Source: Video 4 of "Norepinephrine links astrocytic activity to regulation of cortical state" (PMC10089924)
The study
The authors use in vivo two-photon imaging and electrophysiology in the visual cortex of awake, head-fixed adult mice to study how astrocytes and neurons relate to arousal, norepinephrine and cortical state.

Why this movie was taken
It is a test of in vivo pharmacology. Astrocytes express the red calcium sensor jRGECO1b (magenta, left panel) and neurons express the green calcium sensor GCaMP6f (gray, right panel); both get brighter when calcium rises. The panels show the same field, about 410 µm wide, recorded simultaneously. The legend gives the opposite left-right order; follow the on-screen labels. The label at top left changes from "baseline" to "A61603", an Adra1a adrenergic receptor agonist injected intraperitoneally (10 µg per kg). The legend states 30 min of baseline and 40 min after injection, 10x averaged, median filtered and played at 60 frames per second. No clock is printed. Scale bar 100 µm.

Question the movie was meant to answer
Does calcium activity in astrocytes and in neurons differ between baseline and after A61603, and if so, how?

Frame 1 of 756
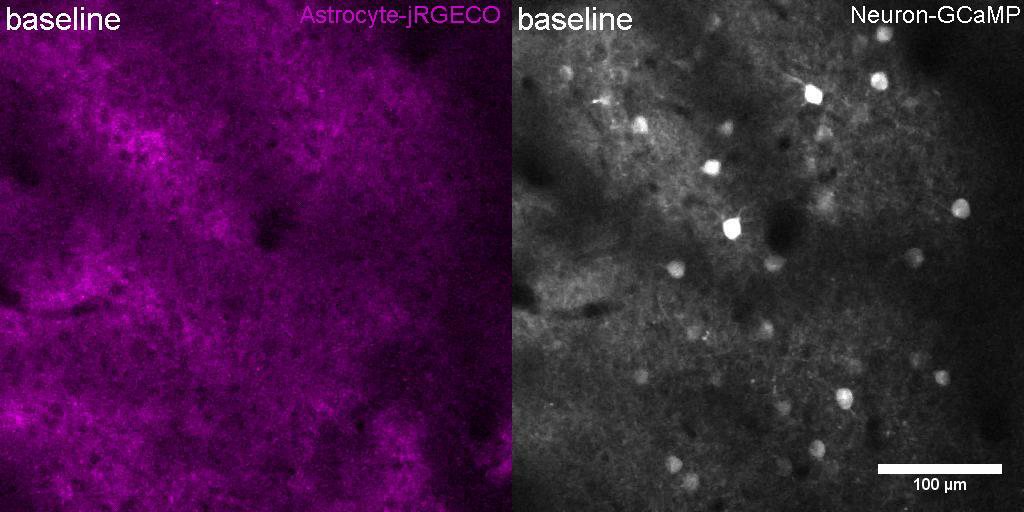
In this patch of awake visual cortex, astrocytes and neurons share a dense neuropil threaded by blood vessels. Astrocytes fill the space between neurons with fine processes, so jRGECO1b forms a continuous mesh, broken by small unlabelled gaps that are probably neuronal cell bodies and by larger voids, dark in both channels, that fit vessels. GCaMP6f marks scattered neuronal somata, a few with visible dendrites, over a haze of neurites.

In other work, arousal drives locus coeruleus axons to release norepinephrine. Astrocytic Adra1a receptors couple through Gq and phospholipase C to IP3, which releases calcium from the endoplasmic reticulum over seconds; neuronal calcium largely follows spiking through voltage-gated channels. A61603 should engage the receptor without waiting for natural release, but given systemically it could also act on neurons or vessels, so recording both cell types together matters.

At baseline, the astrocytes look quiet: jRGECO1b is dim and patchy, with no cell or territory standing out sharply and no field-wide rise. The slightly brighter patches could reflect uneven expression or optical access as much as calcium. A handful of neurons are much brighter than their neighbours, suggesting unequal activity, though expression differences could do the same; only changes over time can separate them.

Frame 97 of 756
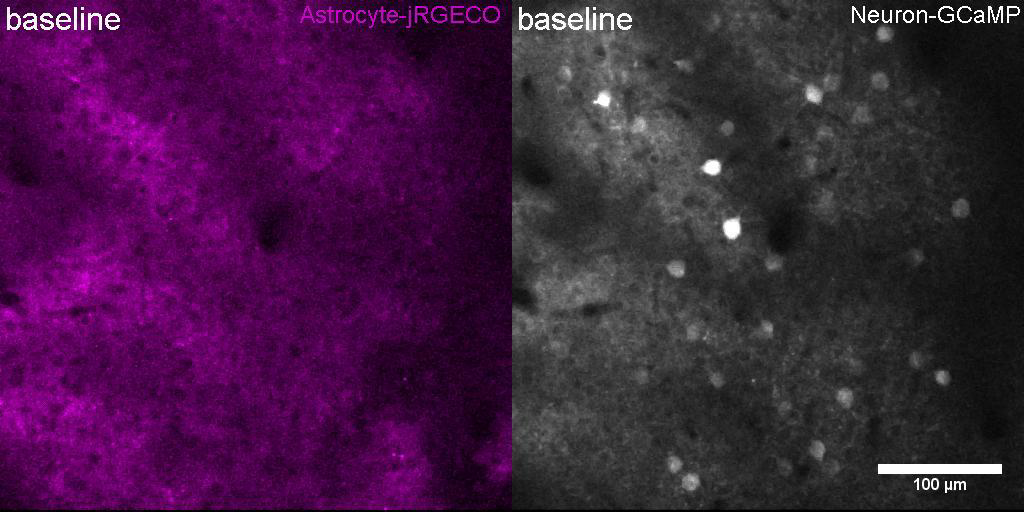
Baseline astrocytes produce brief calcium rises, mostly local, while most of the network stays quiet. Endfeet along both walls of the left-edge vessel light up in jRGECO1b around frames 19 and 33 and near its outer end around 73 to 77, each time fading within a few frames. At 33 the neuronal channel shows no matching change along that vessel, which argues against a focus shift. Endfoot calcium could come from IP3-driven store release or from channels responding to vessel-wall movement; the movie cannot say which. A rounded patch beside the central vessel brightens around 81, but it lies over the brightest neuron, so it is probably GCaMP6f light leaking into this channel, or sensor in that neuron, rather than an astrocyte.

Neurons fluctuate largely together: GCaMP6f rises 15 to 18% across the field at 19 and again around 75, both times with active endfeet, perhaps during brief arousal. Several bright somata also dim early while one near the upper left brightens, but outlines in both channels drift steadily, so a slow focus change probably explains much of this. Two somata near the central vessel saturate the display, so their steady brightness says little about spiking.

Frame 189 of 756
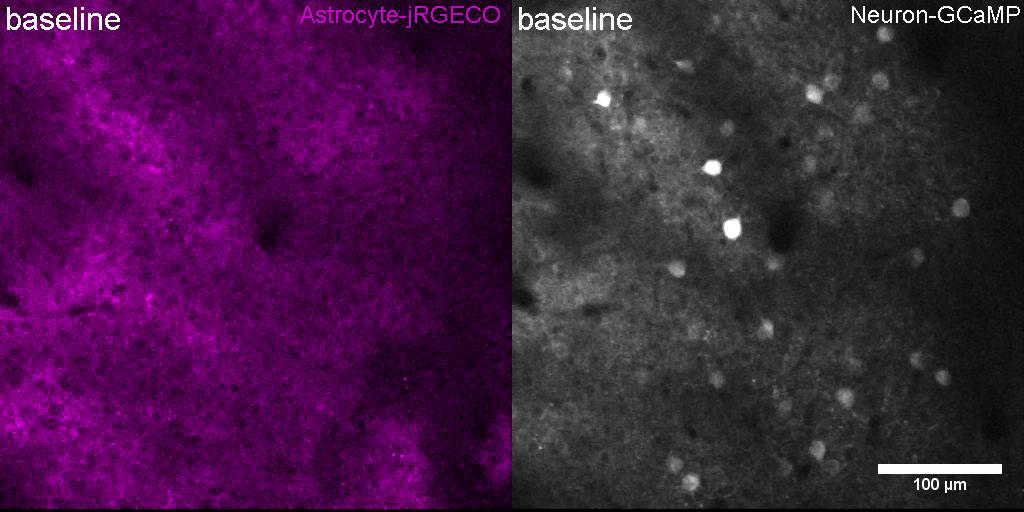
Baseline astrocytes keep producing small, local calcium rises, and some sites fire repeatedly. The clearest is a compact, soma-sized astrocytic flash toward the lower right, beside a patch with little jRGECO1b: it appears at 119, peaks at 121 and is nearly gone by 125, with no neuronal counterpart. Near the left-edge vessel, spots brighten around 128 along the wall and at a compact site just beyond its inner end, which is dim at 143 and 158 and bright again at 189, as if one process or endfoot were reactivating. At 143 the patch above the vessel brightens and later softens, so it is not purely expression. No wave joins these sites, which fits local IP3 or channel-driven calcium rather than a shared norepinephrine signal. If the frames span about 70 min evenly, each covers 5 to 6 s, so faster events would be blurred.

Neurons continue to fluctuate together. GCaMP6f rises about 16% across the field at 103 while jRGECO1b rises only about 6%, so a modest neuronal surge need not recruit the astrocytes. Otherwise both populations stay near their baseline.

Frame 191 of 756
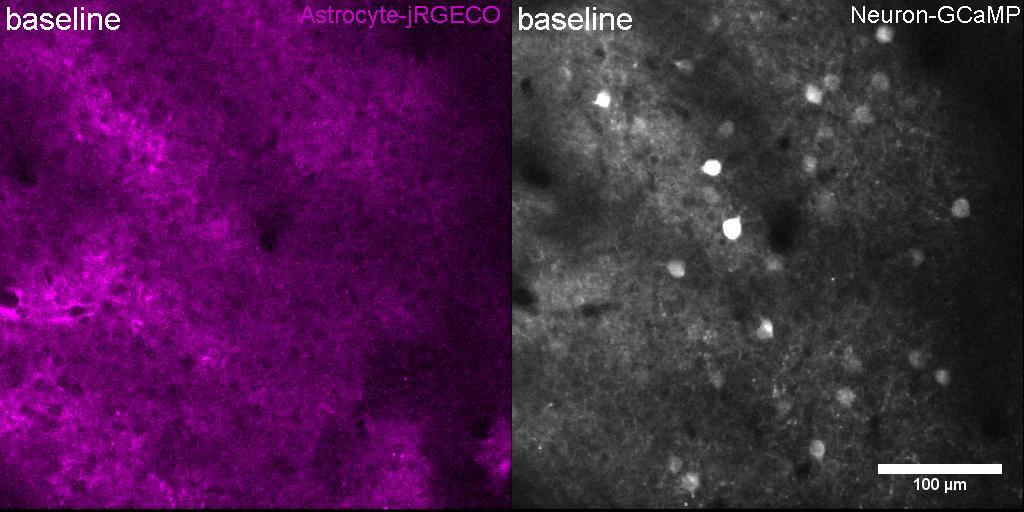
Astrocytes around the vessel at the left edge have switched on together within two frames, about 11 s if the frames are evenly spaced. jRGECO1b now outlines the vessel walls, strongest along the lower wall, and brightens in the adjoining tissue above, where fine processes stand out around dark, probable cell bodies. The lower-left tissue and the lower-right margin rise too, so about a quarter of the labelled field is at least 20% above its resting level: endfeet and arbors are active at the same time, a broader event than the isolated spots at 189. It recurs at the vessel that lit up near frame 33, suggesting a repeatedly excitable site. A rise over seconds fits IP3-driven store release, though the trigger is not visible.

Neurons rise with them. GCaMP6f increases by roughly a tenth across the field and the somata brighten together, although the vessel edge shows no comparable change. A shared surge of this kind fits a brief spontaneous arousal with norepinephrine release, but behaviour is not shown and slight movement may contribute. Because this is still baseline, A61603 cannot be the cause.

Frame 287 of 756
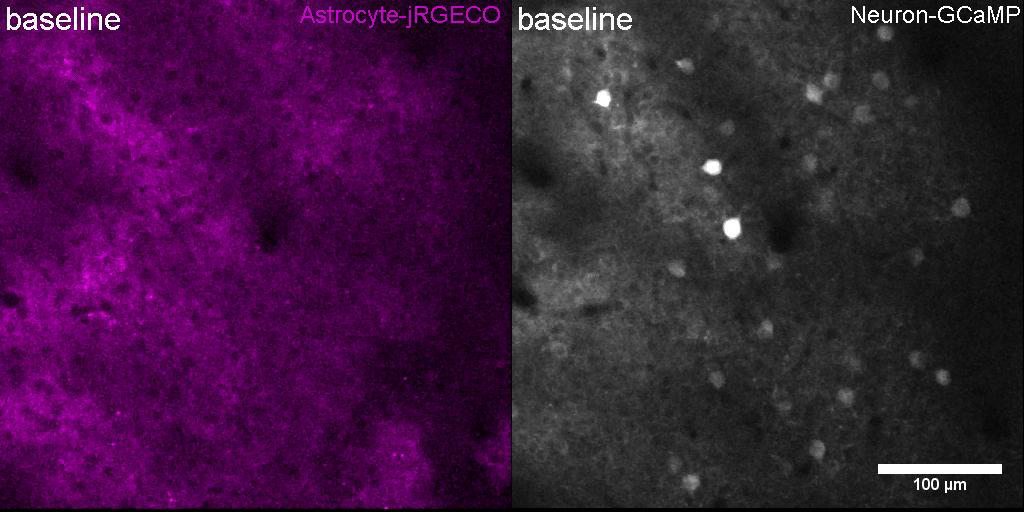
Astrocytes along the left-edge vessel end their broad calcium rise quickly: the bright jRGECO1b outline of the walls has largely gone by 193 to 195, about 10 to 20 s after its peak if frames are evenly spaced. Such recovery fits pumps clearing calcium from the cytosol back into stores or out of the cell, and it shows that the endfoot signal was not fixed labelling. Local events then resume: the vessel edge brightens briefly at 255, and a compact site just beyond the vessel's inner end peaks at 271 and fades by 287, probably the site that flashed before. None of these spreads across the field.

Neurons surge together several times. GCaMP6f rises about 14% at 219, 21% at 245 and 11% at 277, with the somata brightening in step. Astrocytes answer weakly, by 8 to 10%, and some of that could be neuronal light leaking into their channel; at 277 the rise is spread thinly over the field. Shared neuronal activity therefore occurs at baseline without strongly recruiting astrocytes. Slower dimming of several faint somata continues, probably from focus drift or bleaching as much as from lower spiking.

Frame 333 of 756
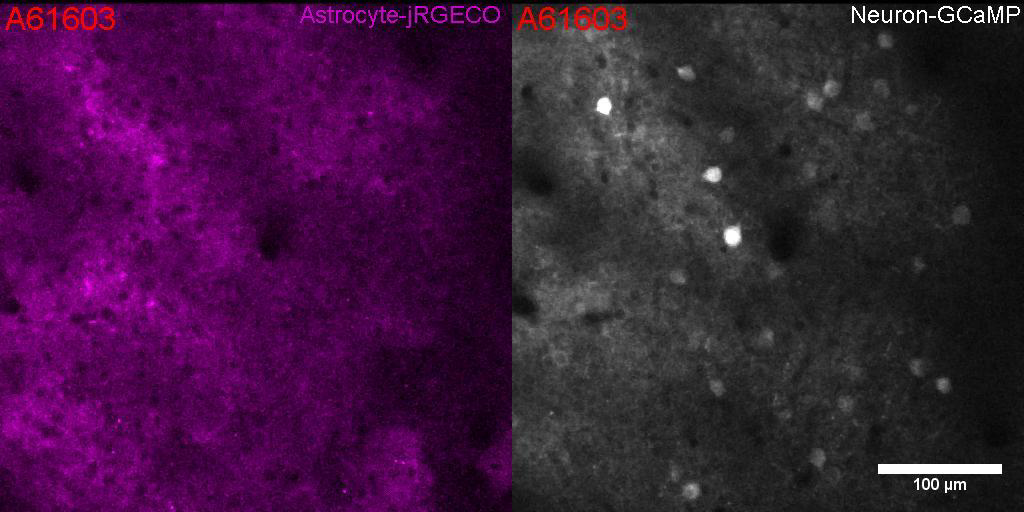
Astrocytes have now entered the A61603 period but show no network-wide calcium response yet. Before the label changes, the site near the inner end of the left-edge vessel brightens again, around frame 318, so local baseline activity continues to the end. By 333, jRGECO1b is sharper in small spots within the upper-left band, including one compact spot, but these resemble the earlier local events. If frames are evenly spaced, the new epoch is only about a minute old. Drug injected into the peritoneum must still be absorbed and reach the brain, so a lag is expected, though any gap for injection is not shown.

Neurons are brighter around 325: GCaMP6f strengthens in the neurites and several somata, then falls by 333, even in the brightest cells. Injection-related arousal that then subsides could explain this, with lower spiking afterward. However, the tissue shifts several micrometres at the label change, so altered focus could contribute, and an A61603 effect on neurons cannot be inferred.

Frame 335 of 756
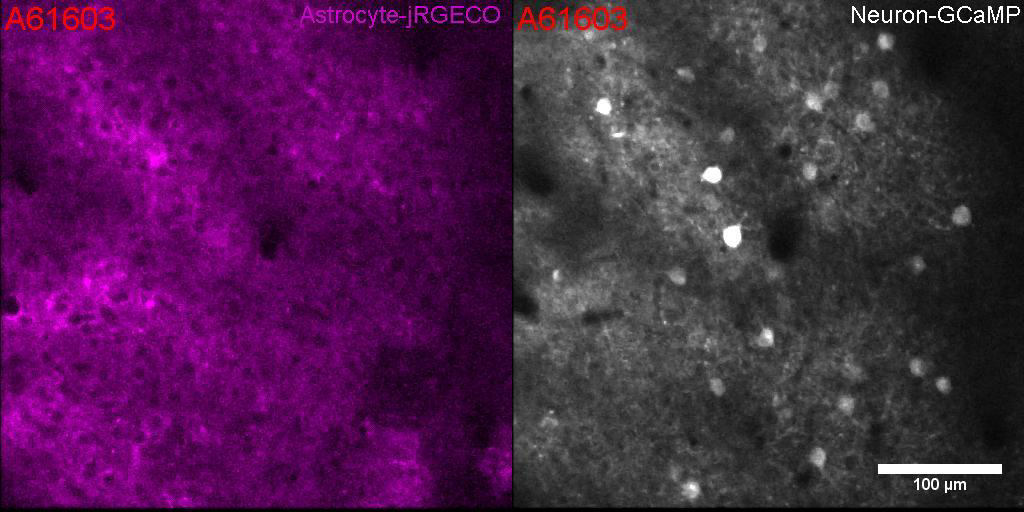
Many neurons and their neurites become active together within two frames, roughly 11 s if frames are evenly spaced. GCaMP6f rises by about a third across the field and strengthens in somata throughout it, as expected from a shared rise in spiking, perhaps during movement or arousal. The rebound means the dip at 333 was brief, not the settled fall in spiking I suggested. New structures appear near the upper-left neuron and above the left-edge vessel, so a slight change of focus may add to the effect.

Astrocytes rise in the same interval, by about a fifth. jRGECO1b strengthens in the upper-left band, where the compact spot is now larger, and around the left-edge vessel. The brightest neurons show faintly in this channel, so some of the diffuse rise could be leaked GCaMP6f light; the endfeet and tissue at the vessel brighten more than that leak could supply. Astrocytes may be starting to respond to natural norepinephrine release or to early A61603; about a minute after the label change the two cannot be separated.

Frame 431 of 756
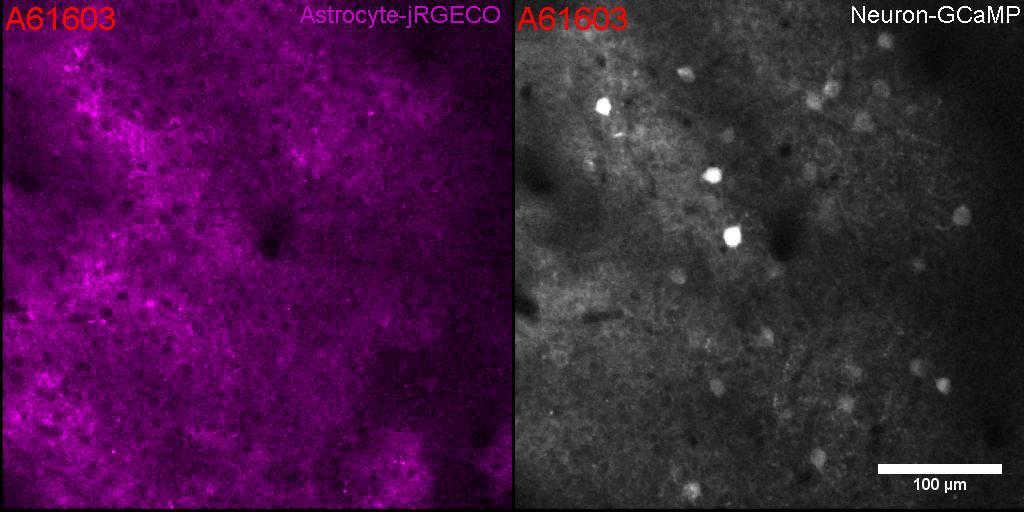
Astrocytes move from modest rises to broad, repeated calcium episodes within the first 8 min after the label change, if frames are evenly spaced. At 349 to 351 jRGECO1b strengthens along the left-edge vessel walls and the arbors beside them, then falls by 367. At 385, about 5.6 min in, roughly half the labelled field rises at least 20%; at 409, about 8 min in, nearly three quarters does, with both vessel walls, the lower-left tissue and the lower-right margin bright together. Smaller episodes follow at 397 and 423. Each is over in seconds to half a minute, and at 415 and 431 only local sites remain. The spread is already beyond anything at baseline, which fits absorbed A61603 engaging Adra1a, Gq and IP3-driven release.

Neurons surge with the largest episodes: GCaMP6f rises about 40% at 385 and 409, and stays high until about 413 while astrocytes fall. In other work, astrocytes follow locomotion-linked neuronal activity by several seconds (PMC10278990); here the two peaks are usually within one or two frames of each other, too close to order. Arousal amplified by the drug could therefore also explain the pairing.

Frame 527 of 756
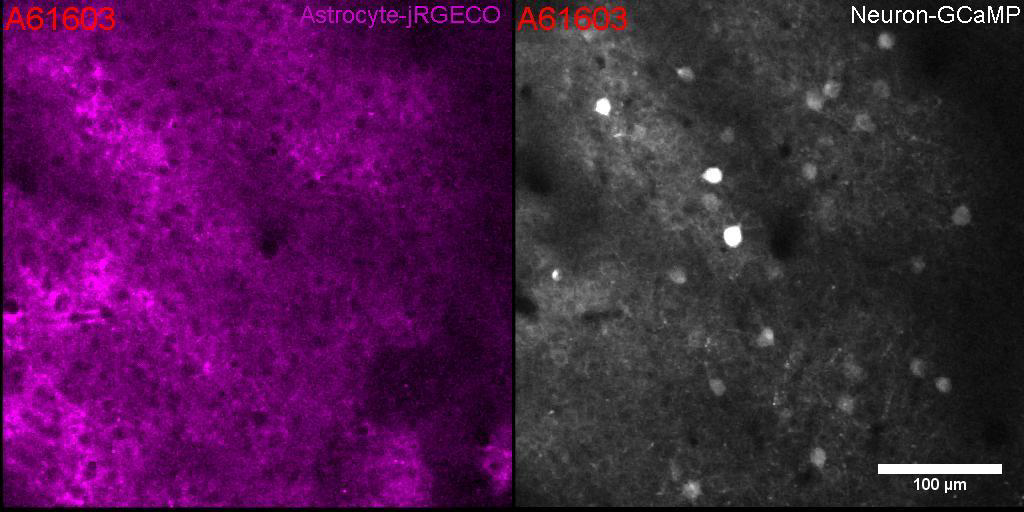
Astrocytes now repeat broad calcium episodes about every one to two minutes, rather than once at the end of this interval. jRGECO1b rises across separate territories at 441, 461, 489, 505 and 527, with a weaker rise at 479; at most of these peaks a third to a half of the labelled field is at least 20% above its resting level. Vessel walls, lower-left and upper-left arbors and the lower-right margin take part together and dim within about 10 to 20 s, leaving flickers at the familiar sites. Such cycles would fit steady Adra1a drive in which IP3-driven release alternates with clearance and refilling of stores, though repeated arousal could set the rhythm.

Neurons rise with each episode, but not in proportion. GCaMP6f increases by about 10 to 20% at most peaks and 31% at 505, yet only 10% at 527, where the astrocytic rise is among the largest so far. A small neuronal structure above the left-edge vessel flashes at 441, 461, 489, 505 and 527, so neuronal activity or slight tissue movement accompanies them. Astrocytic strength is thus partly uncoupled from neuronal strength, as direct receptor drive would predict.

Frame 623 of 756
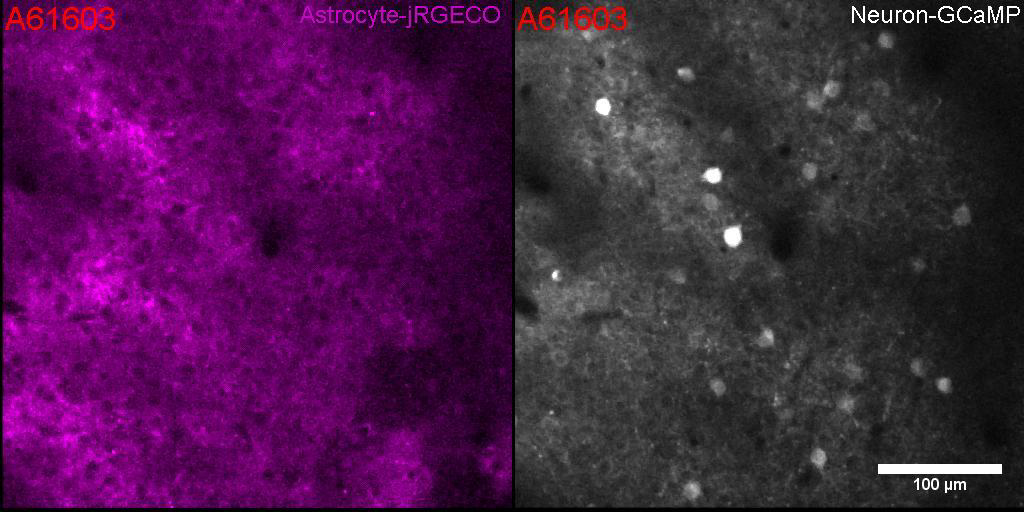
Astrocytes do not hold the broad rise seen at 527; they return to it again and again between about 19 and 28 min after the label change, if frames are evenly spaced. Episodes peak at 535, 551, 561, 573, 589 and 613, about one to two minutes apart, and a further rise has begun by 623. They are as strong as 527 or stronger: at 551 about 70% of the labelled field is at least 20% above rest, with both vessel walls and the lower-left and lower-right tissue bright together. Half of each rise is gone within about 10 to 30 s, and the signal is low between them, as at 543 and 607. Recurrence across separate territories supports ongoing Adra1a–Gq drive, probably with store release alternating with clearance and refilling, though repeated arousal could do the same.

Neurons rise with every episode, then fall between them. The ratio varies: at 535 GCaMP6f surges 43% about 45 s after the stronger astrocytic peak at 527, whereas at 561 and 573 it rises only 14%. The dips at 543 and 607 are the troughs of these shared cycles, though slight focus or collection changes may deepen them.

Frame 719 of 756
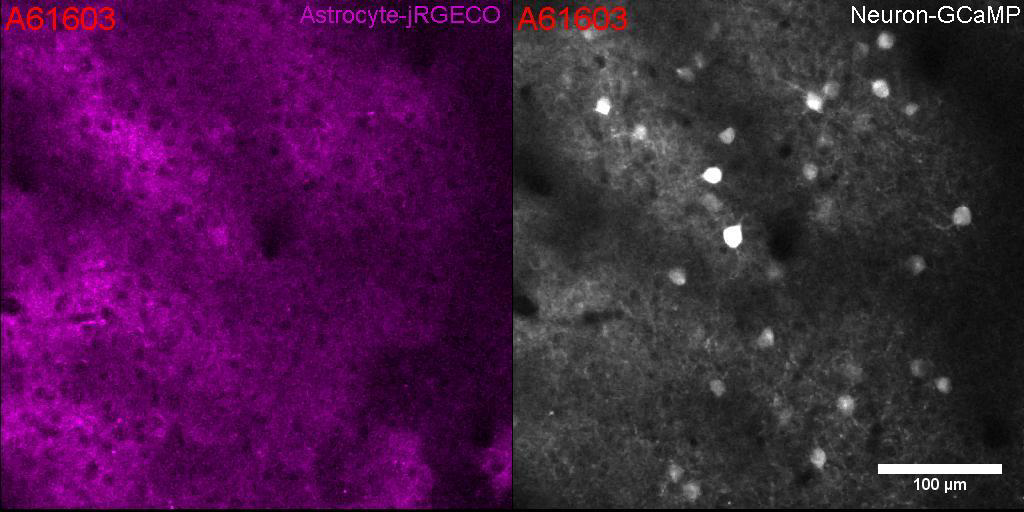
Astrocytes reach their broadest calcium rises so far between about 28 and 36 min after the label change, if frames are evenly spaced. jRGECO1b peaks at 625, 647, 667, 689, 695, 707 and 715; at 625, 647 and 667 about 70% of the labelled field is at least 20% above rest, and at 715 about 80%. Endfeet on both walls of the left-edge vessel, the surrounding and lower-left arbors and the lower-right margin take part each time, and the signal falls back between peaks, as at 639, 655 and 687.

Neurons share these episodes with varying strength. GCaMP6f rises 46% at 647 and 51% at 715, but only about 10% at 689 and 707. By 719 many somata, some with dendrites, are still bright while the astrocytes have already dimmed, so the neurons outlast a rise they had shared. In other work, astrocytes answer a second run weakly within 30 s (PMC10278990); here 715 follows 707 by about 45 s and is larger, so stores appear able to refill by then. A small neuronal structure above the vessel flashes in most episodes, so arousal with slight movement, perhaps amplified by A61603, remains a good candidate alongside direct drug action.

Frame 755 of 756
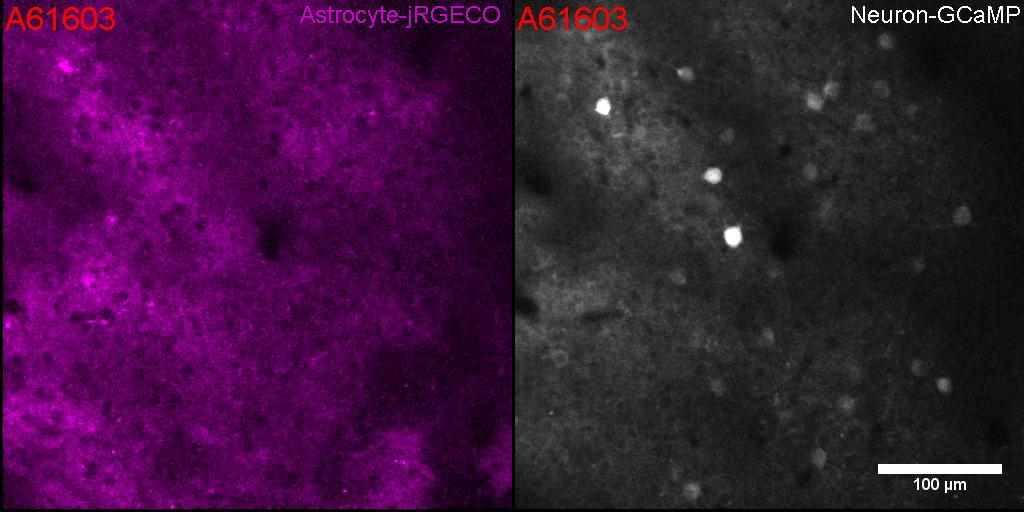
Astrocytes and neurons quieten after the shared surge, then activate together once more as the A61603 epoch ends, about 40 min in if frames are evenly spaced. GCaMP6f is down by 725 and stays low through 743, apart from a small bump near 727; astrocytes keep moderately bright tissue and small sites above the left-edge vessel. A compact site beside that vessel brightens at 743. At 747 jRGECO1b rises in about 80% of the labelled field, one of the two broadest episodes, and GCaMP6f climbs about 26% by 747 to 749. Both fall by 755, when neuronal signal is the lowest of the movie.

A rounded patch near the central vessel in the astrocyte channel, clear at 719 and 749, lies over the brightest neuron, so it is probably leaked neuronal light rather than an astrocyte.

Overall, broad astrocytic episodes become frequent after A61603: about 22 reach a quarter of the field, against one at baseline. Neurons show deeper troughs and larger surges, without a sustained rise. Direct Adra1a drive, amplified arousal responses or both could explain this; one field without a vehicle control cannot decide.

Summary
Astrocytes here wrap vessels and fill the neuropil between neurons; jRGECO1b reports their calcium, while GCaMP6f largely follows neuronal spiking. In other work, norepinephrine drives astrocytic alpha-1 receptors through Gq to raise calcium (PMC7947346). Times assume evenly spaced frames over 70 min.

During baseline, astrocytes mostly made small local rises, repeatedly around the left-edge vessel (frames 33, 128, 271), and one soma-sized flash (121). One broader event lit endfeet and arbors at 191 (about 18 min) and was largely over within about 20 s. Neurons fluctuated together, with modest shared surges at 19, 75, 103, 219 and 245.

About 1 min after the label changed to A61603, neurons surged and astrocytes rose modestly (335). From about 5.6 min (385) to the end, broad astrocytic episodes recurred on average every 1.6 min, each lasting seconds to about half a minute. The widest, at 715 and 747, covered about 80% of the labelled field. Neurons rose with nearly every episode, by about 10 to 50%, and fell between them.

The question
Yes, both differ in this field. Astrocytes: about 22 episodes after A61603 raised at least a quarter of the labelled field by 20% or more, against one at baseline (191). Resting astrocytic signal rose only slightly, so the change is in recurrence, extent and size rather than a sustained elevation. Neurons: mean GCaMP6f did not increase, but its range widened, with surges larger than at baseline (385, 535, 647, 715) and troughs that fell about 14% below baseline; bleaching could lower the troughs but not enlarge the surges.

The two networks peak together within the time resolution, yet not in proportion: at 527 and 707 astrocytes rise strongly while neurons rise about 10%, and at 535 neurons surge more. Leaked GCaMP6f light is too small to explain the astrocytic rises. Direct Adra1a drive fits the onset and persistence; arousal whose effects the drug amplifies fits the shared timing. In another recording from this study, without drug, a broad astrocytic surge also occurs within 10 min, without an overall neuronal rise, so such events need no drug; their frequency here is what changes. One field, possible slight movement, and no vehicle or behaviour record prevent firm attribution.

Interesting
Astrocytes beside the left-edge vessel fire repeatedly before A61603, and its walls join the broad episodes afterward. This could be an excitable perivascular site, driven by stores or by wall movement. I am sure of the recurrence, not the cause. Imaging vessel diameter alongside calcium, with and without IP3 receptor 2, would test it.

One patch toward the lower right, roughly 50 µm across, stays dark in jRGECO1b throughout, although GCaMP6f marks neurites and neurons there. Its small changes follow GCaMP6f closely, as leak or out-of-focus light would. It is probably the territory of one or more astrocytes lacking the sensor; staining for astrocyte markers and the sensor would decide.

The upper-left neuron becomes bright early and stays so, while several neurons bright at frame 1 dim but return during the A61603 surges (409, 535, 647, 719). Both channels drift steadily from their frame 1 pattern, so slow focus change probably explains the gradual part and activity the returns. Repeated z-stacks and a structural marker would separate these.

